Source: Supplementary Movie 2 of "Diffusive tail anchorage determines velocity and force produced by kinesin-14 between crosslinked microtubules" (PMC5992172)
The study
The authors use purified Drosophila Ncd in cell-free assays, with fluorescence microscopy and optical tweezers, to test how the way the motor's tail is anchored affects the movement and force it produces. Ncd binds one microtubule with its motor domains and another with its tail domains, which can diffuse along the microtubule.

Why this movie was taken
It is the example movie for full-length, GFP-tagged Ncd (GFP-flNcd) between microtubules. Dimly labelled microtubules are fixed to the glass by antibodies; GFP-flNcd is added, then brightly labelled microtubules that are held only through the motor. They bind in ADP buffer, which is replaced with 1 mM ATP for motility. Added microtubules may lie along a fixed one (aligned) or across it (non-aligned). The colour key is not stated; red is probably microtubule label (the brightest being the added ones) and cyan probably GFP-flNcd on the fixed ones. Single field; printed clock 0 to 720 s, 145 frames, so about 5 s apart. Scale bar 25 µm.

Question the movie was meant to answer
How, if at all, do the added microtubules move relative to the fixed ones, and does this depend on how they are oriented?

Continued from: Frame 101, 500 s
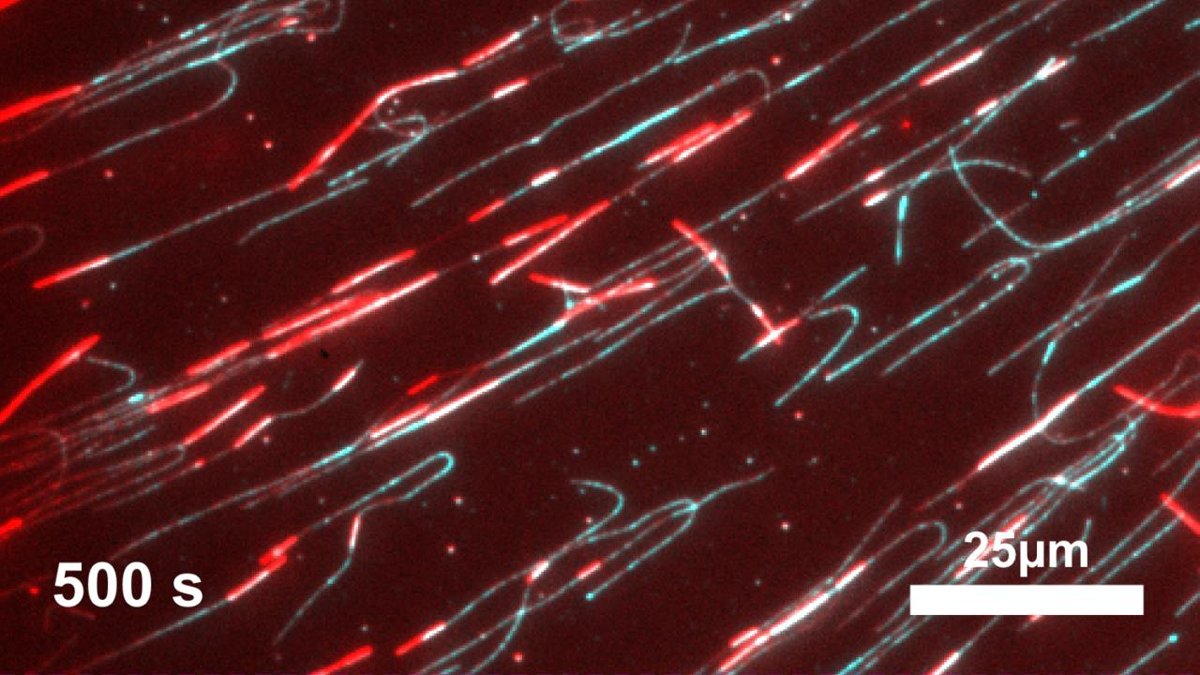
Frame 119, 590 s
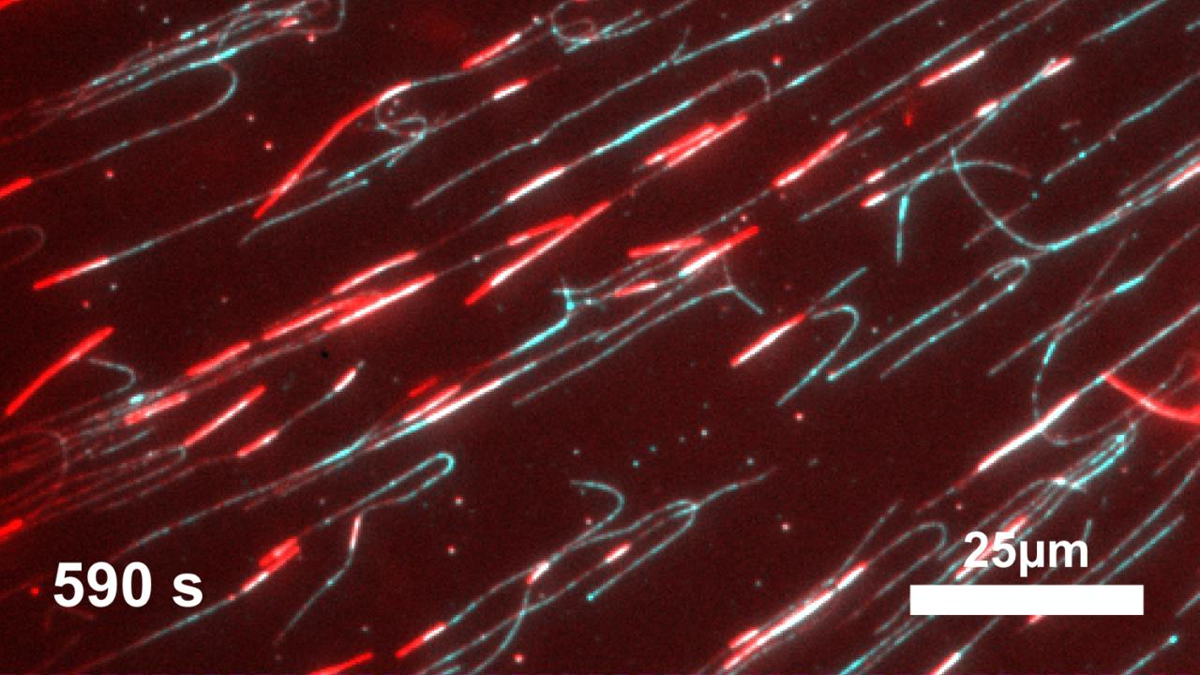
Ncd slides the two central added microtubules further apart along their oblique track, exposing the fixed filament between them. Their opposite directions could reflect motor domains walking on added filaments of opposite polarity, or two fixed filaments, since the dim track forks.

Each then changes track. The upper one runs off the track's end, swings around its trailing contact by 545 s and settles nearer the bundle axis. The lower one, crossing a single fixed filament, swivels into line with it between 545 and 560 s, probably because added Ncd crosslinks capture thermal pivoting.

At the right, the second crossing filament travels about 9 µm along its axis by 525 s (near 220 nm/s), then swings against the long bowed one by 555 s. An end then moves out the opposite way, so the two probably slide past each other.

Aligned sliding still varies: one filament in the central bundle advances about 12 µm (near 140 nm/s), leaving a shorter piece behind, while another in the left bundle catches up with a neighbour and stalls by about 580 s.

The filament crossing the knot runs onto a neighbour's end and is gone by 545 s. That neighbour later lengthens about 3 µm there, suggesting capture and sliding rather than detachment.

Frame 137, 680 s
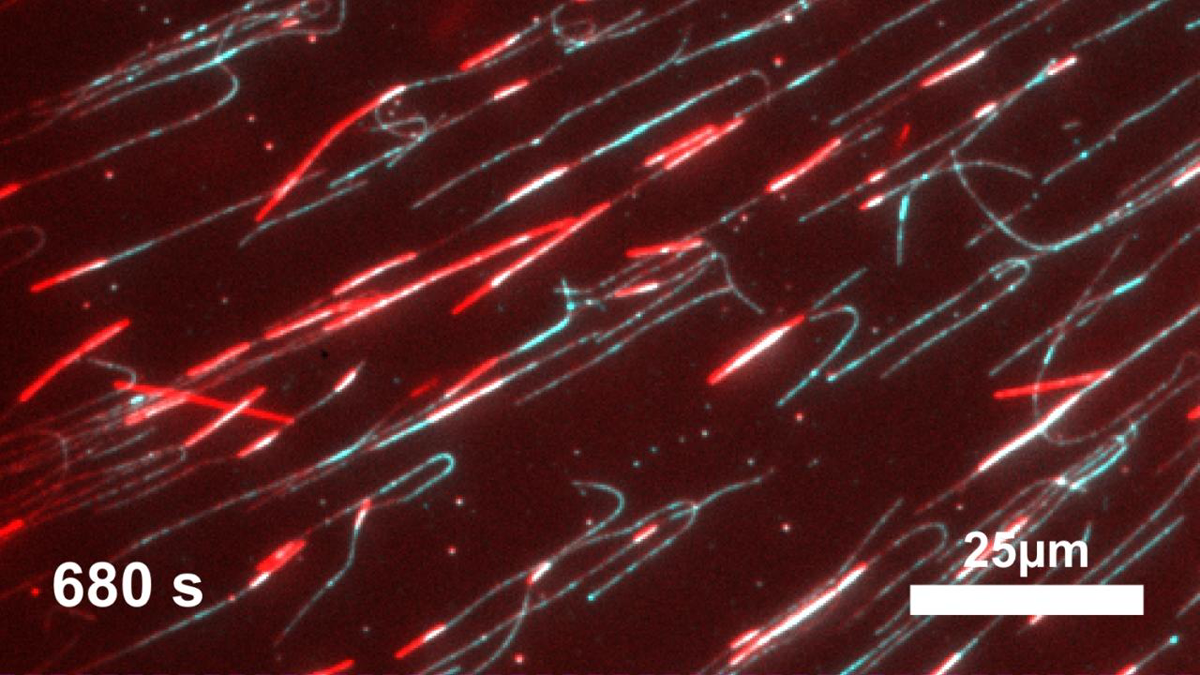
Ncd passes an added microtubule between fixed filaments, changing how the two are oriented on the way. The microtubule slides off the central bundle's end by 605 s and swings through the gap, partly out of focus at 620 s. By 635 s it lies along a curved side filament, which it follows at about 150 nm/s. It runs off that filament's end, crosses a neighbouring bright microtubule by 665 s and is aligned with it by 675 s. Few crosslinks probably let it pivot at each end until additional Ncd captured it.

A crossing microtubule at the right draws clear of the longer bent filament it lay against by 620 s, straightens by 650 s, then travels mostly lengthwise at about 190 nm/s while rotating. It is only 12 µm long, against 18 µm for the earlier long filament, so it is probably the one that came in from the edge of the field near 490 s.

Aligned sliding goes on beside this: in the dense left bundle an added filament emerges from a stationary one and runs about 7 µm (near 90 nm/s) until it meets its stalled neighbour. Another microtubule, about 19 µm long, lands across the left bundle by 680 s, so capture continues. Many aligned filaments still barely move.

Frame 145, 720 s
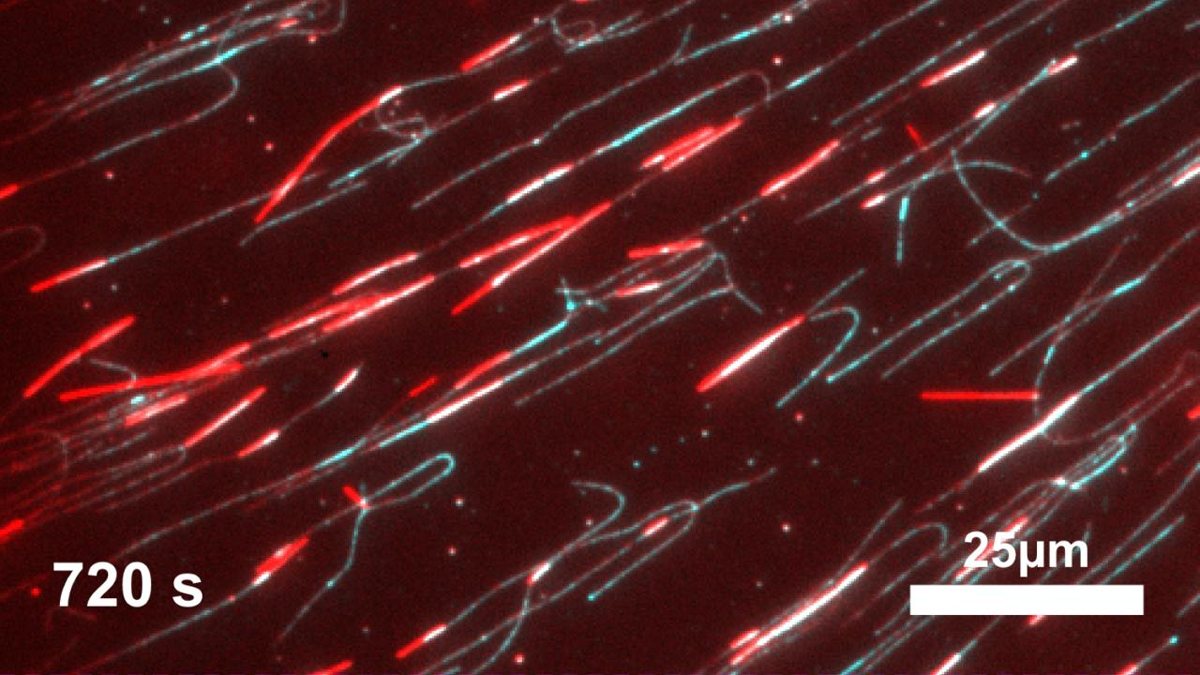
Ncd drives crossing microtubules farthest to the end of the movie. The 12 µm one at the right travels about 8 µm lengthwise, speeding from roughly 100 to 250 nm/s as it leaves the bright aligned filament until only its trailing end touches the curved fixed one. A tiny contact thus suffices, and losing other crosslinks probably removed drag. If motor domains walk on the added filament, that trailing end should be its minus end.

The newly captured 19 µm microtubule also advances about 6 µm (near 150 nm/s), turning some 20° toward the bundle and bowing, probably as extra crosslinks draw it into alignment. Short filaments show how freely few-motor joints pivot: one swings off a track between 715 and 720 s, while another repeatedly reorients.

Most aligned filaments barely move, though a 3 µm gap opens in the central bundle, probably through sliding. Overall, crossing favours fast lengthwise motion, consistent with less tail slip, but aligned speeds overlap, presumably because polarity and motor number also matter.

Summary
Ncd crosslinks two microtubules, holding one with its tails and stepping along the other with its motor domains. At clock 0 s, GFP-flNcd decorates the fixed filaments and holds added ones along or across them. By 60 s added microtubules are sliding, some in opposite directions on neighbouring tracks, so flow is an unlikely cause. Crossing microtubules travel along their own axes, about 190 nm/s for the first (0–35 s), 180 for a long bowed one (130–175 s) and 250 for another near 720 s. Aligned ones range from immobile to about 185 nm/s, many running at 40–110. Long crossing filaments repeatedly bow and straighten (130–360 s), probably as motors push against crosslinks that hold and then release. Others arrive from solution, pivot at small contacts and are captured into line with new tracks, or vanish. By 720 s many aligned filaments have still barely moved. A plausible account is that tails slip along the microtubule in aligned pairs, wasting part of each step, while polarity and motor number add variation.

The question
Added microtubules clearly move relative to fixed ones in both orientations: aligned ones slide along the track, and crossing ones travel lengthwise across it, often pivoting and bending (0–60, 130–175 and 680–720 s). Orientation matters, though not alone. The best evidence is one filament that crossed tracks at about 190 nm/s (0–35 s), swung into line by 45 s, and then slid at about 55–65 nm/s (100–175 s), although it had changed partner. The fastest crossing runs also match microtubules gliding over rigidly anchored, tailless Ncd in a companion movie (about 260 nm/s, two filaments followed), as expected if tails barely slip across their own axis. Yet speeds overlap: one aligned filament briefly reached about 185 nm/s (245–270 s), and a strained crossing one slowed to about 50 (290–330 s). Polarity is unmarked, so the immobile aligned filaments may be locked parallel pairs, as reported for Ncd (PMC7244531). I followed selected filaments, and tail slip itself is not visible.

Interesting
First, crossing microtubules bow, hold an S-bend (290–330 s) and spring straight. Ncd may be both driver and brake, with different contacts opposing one another. I am confident of the bending, less of the cause. Computing force from curvature and stiffness while varying Ncd density would test it.

Second, microtubules running off a track pivot and join another (225–240, 400, 445, 545–560 and 605–680 s). Thermal swinging captured by added crosslinks could let Ncd align filaments without precise steering. Confidence is moderate. Comparing alignment rates in ADP and ATP would separate capture from active turning.

Third, aligned microtubules slow or stop as they overrun their track's end. One fell from about 45 to 13 nm/s once its front passed the end (330–415 s), another from 185 to about 40 and then almost nothing (270–415 s), and a third kept about 115 nm/s until it stopped at 235 s with roughly 2 µm of overlap. A crossing filament, in contrast, sped up on a tiny contact (680–720 s). Possibly Ncd is retained in the shrinking overlap, so that crowded motors or the cost of confining diffusing tails opposes sliding; this could preserve overlaps in a spindle. I am fairly confident of the slowing, from three filaments, but not of the cause. Plotting speed and GFP-flNcd density against overlap length would test it.

